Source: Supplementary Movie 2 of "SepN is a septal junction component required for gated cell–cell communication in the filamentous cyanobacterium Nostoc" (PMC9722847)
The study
Nostoc sp. PCC 7120 grows as chains of cells. Neighbouring cells exchange molecules through septal junctions, protein tubes crossing the septum between them. The authors study proteins of these junctions using mutants, fluorescence microscopy, dye-exchange tests and cryo-electron tomography, and ask how filaments respond to stress.

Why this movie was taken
It belongs to a set of three comparing wild type and two mutants after UV stress. This one shows the ΔfraD mutant, which lacks the septal junction protein FraD. Cultures were exposed to UV-C for 5 min, then spotted on BG11 agar and imaged with a 40x objective. Single panel: brightfield (grey) merged with red autofluorescence from the photosynthetic pigments of living cells; the authors use loss of red to trace cell lysis. One image per minute; the printed clock gives time after UV treatment, 18 to 278 min in this file. Scale bar 10 µm.

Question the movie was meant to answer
After UV exposure, do cells of a ΔfraD filament lyse, and if so, when and in what pattern along the filament?

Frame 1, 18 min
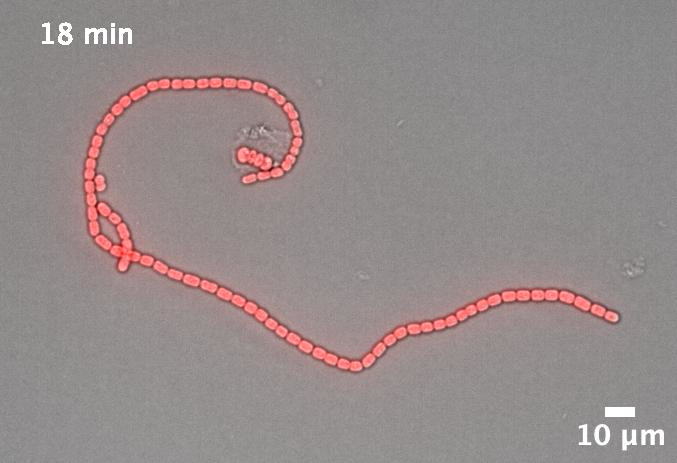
The organism is a chain of photosynthetic vegetative cells, each with its own cytoplasmic membrane and peptidoglycan, enclosed together by a continuous outer membrane. In wild type, septal junctions let small molecules diffuse between neighbouring cytoplasms, and earlier work shows these tubes close when cells lose membrane potential or suffer oxidative stress. FraD contributes to the plug of the junction; without it, junctions lack their normal plug and cap, molecular exchange is reduced and gated closure is lost. UV-C damages DNA and probably the photosynthetic machinery too, so the test is whether damaged cells die singly, in runs or all together when junctions are defective.

At 18 min the cells are still intact. Every cell in the long filament keeps its pigment autofluorescence, strongest near the cell periphery where the thylakoids lie, and no gaps or emptied cells interrupt the chain. Several cells have a mid-cell constriction, so they were probably dividing when irradiated. No heterocysts stand out, as expected on nitrate-containing BG11. Short pigmented chains lie beside or across the filament, and one compact group of rounder cells sits next to granular debris. They may be earlier breakage products, but one frame cannot show that, nor whether the debris came from lysed cells.

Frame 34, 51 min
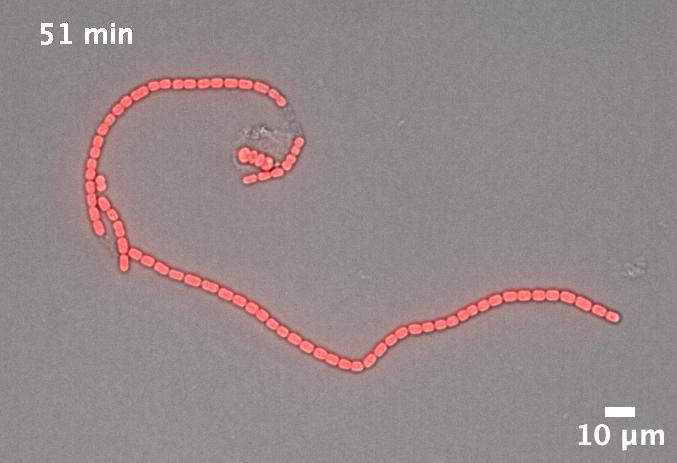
Lysis has begun, and it takes out small adjacent groups of cells. About two neighbouring cells beside the crossing short chain lost their pigment between 31 and 33 min, and two more in the curved arm followed, one at 44 min and its outer neighbour at 46. Within each pair the cells emptied in turn, a minute or two apart, so even these small groups are successive deaths rather than one shared event. Each cell went from full autofluorescence to a faint granular ghost within about one to two minutes. That suggests envelope failure under turgor and dispersal of the contents rather than slow bleaching. The ghosts resemble the debris present at the start, so that debris plausibly came from earlier lysis.

The filament is now split into three pigmented stretches. Cells flanking the first gap have survived at least 17 min, so death is not yet spreading beyond these pairs. Loss in quick succession could reflect leakage or a shared failure through junctions that cannot close, but sister cells with similar damage would look the same. Separate sites and times suggest uneven UV injury.

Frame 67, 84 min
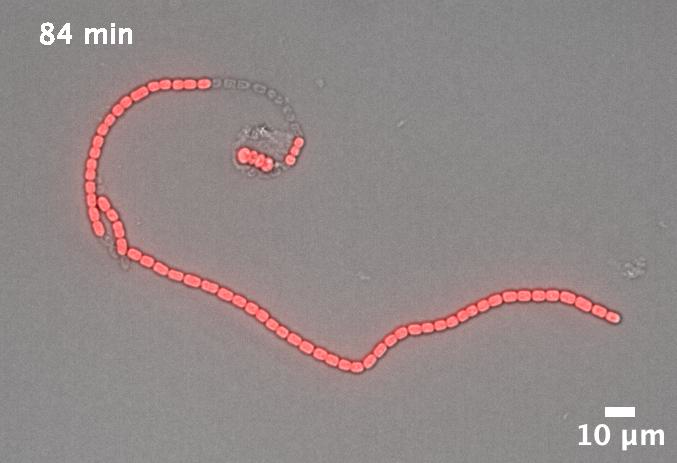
Lysis has now become a run: the dead zone in the curved arm extends into living neighbours. After the gap had stood for about 30 min, six cells at its long-arm edge emptied between 77 and 82 min, close to one per minute. The first four died in order away from the gap, but the sixth was already empty at 81 min while the fifth still held pigment. The run was therefore fast and mostly stepwise, yet not strictly cell by cell. The ghosts keep cell-shaped outlines in line, so the wall probably persists after the membranes fail.

Elsewhere, the end cell of the crossing chain died by 56 min and a small isolated pair by 62. On the inner fragment the third cell from its free end emptied at 66 min and the two outer cells a minute later; a fourth followed at 80, leaving three. A dead neighbour leaking ions through ungated junctions could depolarise the next cell and propagate lysis. However, cells bordering the first gap remain pigmented after 50 min, as does the long trailing stretch. An open junction alone is therefore probably insufficient, and shared local UV injury could also explain the run.

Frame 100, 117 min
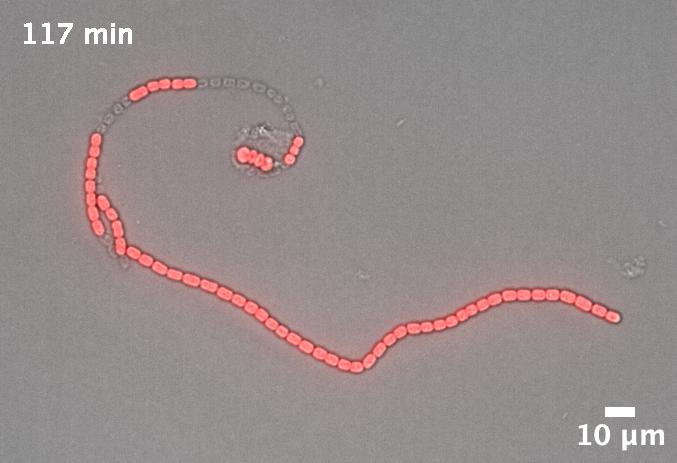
Lysis has opened a second internal site and then eaten into the cells beside it. Between 84 and 90 min, two adjacent cells in the curved arm lost all pigment, although several living cells separated them from the older dead run. This site therefore did not arise by contact with that run, which fits uneven injury. From there death advanced by single cells: between 100 and 106 min one cell died at each end of the living segment between the two gaps, and another beside the new gap followed by 112 min. About five cells remain there.

The spread is one-sided, because the cell on the new gap's other edge has kept its pigment for at least 27 min. The cells bordering the first gap and the whole trailing stretch also persist. Stepwise losses next to dead cells favour some neighbour effect, perhaps leakage through ungated junctions, but survivors at equally exposed edges suggest that a cell's own damage decides whether it succumbs.

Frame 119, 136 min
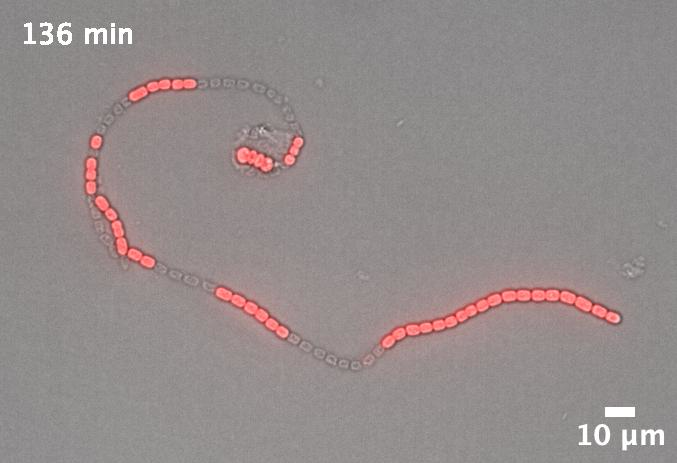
Lysis has broken out in the long trailing stretch, so its earlier persistence was a delay, not protection. Nothing changed until 123 min. By 125 two separate cells had died in the segment between the newer curved-arm gap and the first gap, and at 126 one cell in the trailing stretch, each between living neighbours. At the bend, two cells faded together at 129 min with a living cell between them, which was empty a minute later; five were lost by 133 and eight by 136, death extending in both directions. On the far side of the bend, too, the cell one position beyond the edge faded before the edge cell did.

The four-cell gap did not grow outward from the single ghost. A cell three positions away died first, at 132 min, and the two between emptied in order back toward the old ghost by 135. The last two cells at the first gap also died, at about 135 min, roughly 100 min after it opened and 10 min after a ghost appeared on their other side.

The clustering of so many deaths within minutes suggests that neighbours influence one another, perhaps through leakage via ungated junctions. The skipped cells and the reversed order mean that lysis does not simply pass from each ghost to the next cell; similar UV damage maturing in adjacent cells remains possible, and individual readiness probably sets the sequence.

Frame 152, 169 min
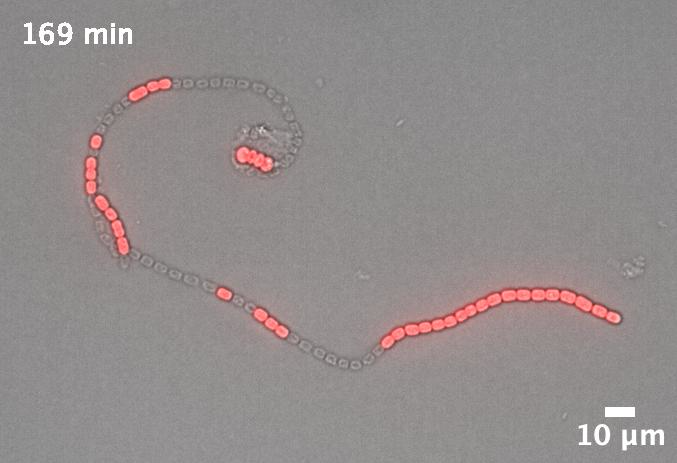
Lysis continues as small, separate bursts. Two cells at the edge of the old curved-arm run were lost by 147 min, one still faintly pigmented then and empty by 152. The three-cell remnant near the compact group emptied between 147 and 152 min, and the two cells between the crossing and the four-cell gap followed by 158. Within the six-cell segment before the bend, one cell died between living neighbours by 164 min; by 169 its neighbour on one side had died too, while the other side held.

This repeats the pattern of new internal foci followed by adjacent loss. However, the spread at the bend stalled: after its last faded cells emptied, the trailing stretch lost none. A lone curved-arm cell with ghosts on both sides has also survived these 33 min. Leakage through ungated junctions may tip weakened neighbours into lysis, but such survivors must differ in UV damage or be isolated, perhaps because their junctions were severed or blocked. The images cannot distinguish these.

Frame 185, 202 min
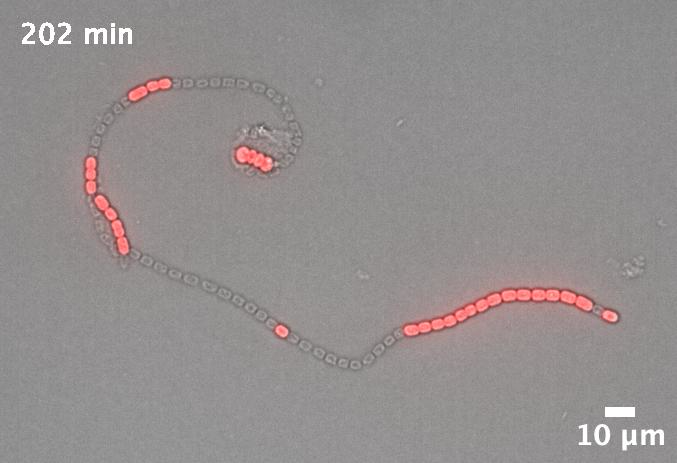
Lysis has resumed at old edges and opened one new internal site. The lone cell before the bend emptied by 174 min, soon after it had ghosts on both sides. The three-cell remnant beside it then died in sequence away from that gap, one cell by 186 and the next by 202 min, while its last cell, long exposed to the bend's dead run, survives. The trailing stretch lost its edge cell by 186 and the next by 191 min, then held. The earlier stall was therefore only a pause.

One cell next to the tip cell also died by 186 min between living neighbours, and both are still pigmented 16 min later. The ghost is shorter than a living cell, as expected after turgor loss.

The lone curved-arm cell emptied by 186 min, so its survival was only a delay, and any isolation gave no lasting protection. Sequential loss fits leakage or mechanical stress from dead neighbours, but the uneven delays probably reflect each cell's own UV damage.

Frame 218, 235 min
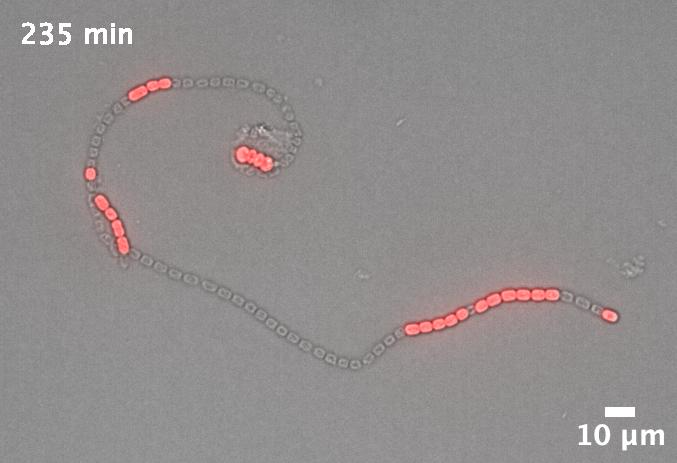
Lysis came as one more burst, all between 202 and 218 min, and then stopped for the remaining 17 min. In the trailing stretch, the next loss skipped a cell: at 207 min a cell one position away from the old ghost near the tip emptied, while the elongated cell between them was still full at 208. That cell then died with ghosts on both sides, faded at 209 and empty at 210, as did the lone cell before the bend at about 211. The elongated cell had tolerated its first dead neighbour for over 25 min but outlived the second by only two or three, so it was either nearly failing already or was tipped over by the new loss. By 216 min another internal cell had died between living neighbours, splitting the trailing stretch. Its short ghost again fits turgor loss, perhaps with neighbours pressing in.

The three-cell segment between the curved arm and the crossing lost both end cells, at 214 and 218 min, each facing a dead run, and its middle cell survives.

Edge losses fit leakage through ungated junctions or one-sided septal stress, but the skipped cell shows that spread is not strictly sequential. The tip cell and other long-exposed survivors probably carry less UV damage or better isolation.

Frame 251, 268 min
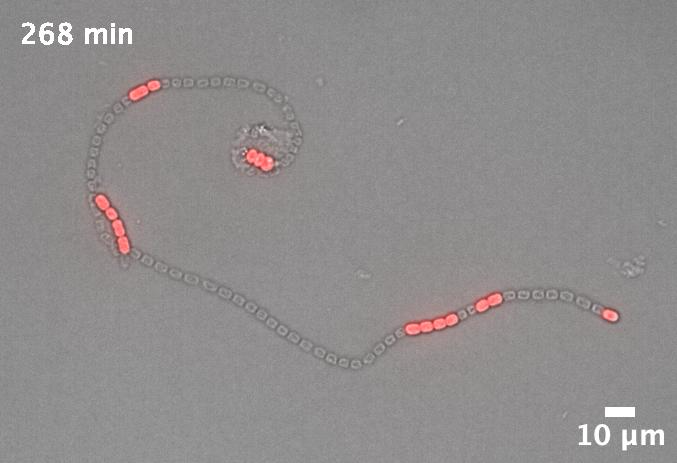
Lysis has resumed after the pause, which lasted until 246 min. At 252 min a cell in the outer six-cell segment of the trailing stretch emptied between living neighbours; the next cell inward followed within about two minutes, and the two on its outer side were lost at 260 to 262. Of that pair, the cell facing the old ghosts went first, while its neighbour, next to the new ones, was still faintly pigmented at 262. Death therefore closed in from both sides rather than running as one wave. It then stopped at two survivors, but across the older single-cell gap another edge cell emptied at 263.

The compact group lost an end cell at about 247 and the curved-arm trio its edge cell at 252. The lone cell between the curved arm and the crossing died at 264, about 46 min after losing both neighbours.

This clustering fits leakage through ungated junctions tipping weakened cells over. The long, uneven delays, and the unchanged crossing chain and tip cell, suggest that each cell's UV damage still sets its timing.

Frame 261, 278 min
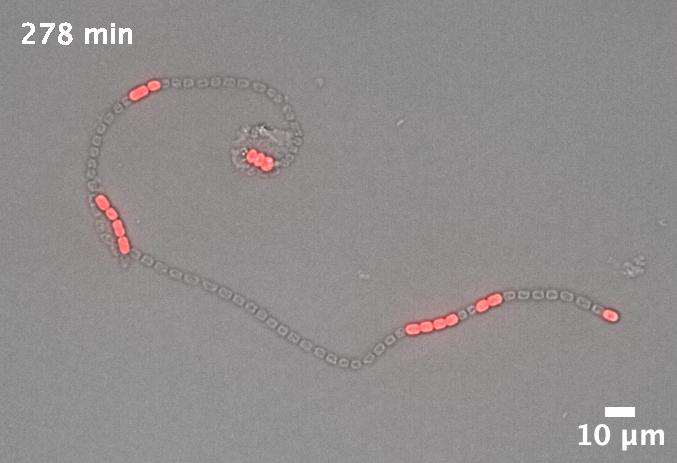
No further cell lysed in these 10 min. Every cell pigmented at 268 min is still pigmented at 278, including those directly bordering ghosts. Earlier pauses lasted longer and then broke, so this quiet spell does not show that death has ended, and retained pigment shows only that these cells have not lysed, not that they are healthy.

By now most of the long filament is a chain of emptied cells still joined in line, so the wall has outlasted the cell contents. About nine pigmented cells remain in it: a pair in the curved arm, groups of four and two in the trailing stretch, and the tip cell. The crossing chain and compact group also persist.

Across the movie, ΔfraD cells lysed over hours, at scattered sites that often widened into adjacent cells. Leakage through ungated junctions probably contributes, but clustered UV damage could too; separating them needs the wild-type comparison.

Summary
In wild-type *Nostoc*, septal junctions link the cytoplasms of neighbouring cells and close under stress. Without FraD, the junctions lack a normal plug and cap, so exchange is reduced and gated closure is lost. After UV-C, this ΔfraD filament was fully pigmented at 18 min. Lysis began between 31 and 33 min with about two adjacent cells beside the crossing chain. Six cells of the curved arm emptied in a run between 77 and 82 min. The trailing stretch stayed intact until about 125 min, then lost eight cells around the bend by 136 min. Bursts and pauses followed, with new internal sites at about 159, 181, 215 and 252 min, often widening into neighbouring cells. The last losses came at 263–264 min. At 278 min about nine pigmented cells remained in the long filament among ghosts still joined in line. Each cell emptied within a few minutes, which fits membrane failure under turgor. Leakage through ungated junctions may tip damaged neighbours into lysis, but each cell's own UV injury probably sets much of the timing.

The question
Yes, the cells lyse, asynchronously, from 31–33 min to 264 min. Death starts at scattered sites, single cells or small groups, including some between living neighbours, and often takes several adjacent cells within minutes (77–82, 129–136 and 252–262 min). It is not one travelling wave: spread is often one-sided, stalls, sometimes skips a cell (81, 129, 135 and 207 min) and once ran back toward an older ghost (132–135 min), and some edge cells survive for over an hour. The 18, 84, 136, 169, 235 and 278 min frames show the progression. The companion wild-type movie looks different: cells there empty mostly singly, neighbours usually many minutes apart, and about two-fifths of the pigmented area is lost by 311 min, against nearly four-fifths here by 278. With one field per strain, the movies support collective lysis in the mutant but do not show why it happens.

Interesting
The crossing chain lost one end cell by 56 min, but its other four cells persisted to 278 min beside the long filament's ghosts. Released contents alone may therefore be insufficient to kill, making connection along the filament important. Confidence is low because this is one chain. Laser-killing cells beside separate or connected filaments would test it.

Clustered deaths were not always in neighbour-to-neighbour order. At 132 min a cell three positions from an old ghost died first and the two between followed within three minutes; near the tip, at 207 min, a cell one position beyond a ghost died while the elongated cell between lived until about 209. The order is clear, though the skipped cells outlived their neighbours by only a few minutes; differing DNA damage or cell-cycle stage is a guess. Staining DNA lesions, tracking divisions before UV and imaging membrane potential would test whether a skipped cell is already depolarised.

Ghosts stayed in line for hours, and some were shorter than living cells. The loss of contents is clear. That peptidoglycan persists and shrinks as turgor falls is probable, and a dead cell might thereby load its neighbour's septum. Wall labelling, osmotic support during UV, and cryo-tomography of ghost-bordering septa could test whether mechanical stress helps spread lysis.

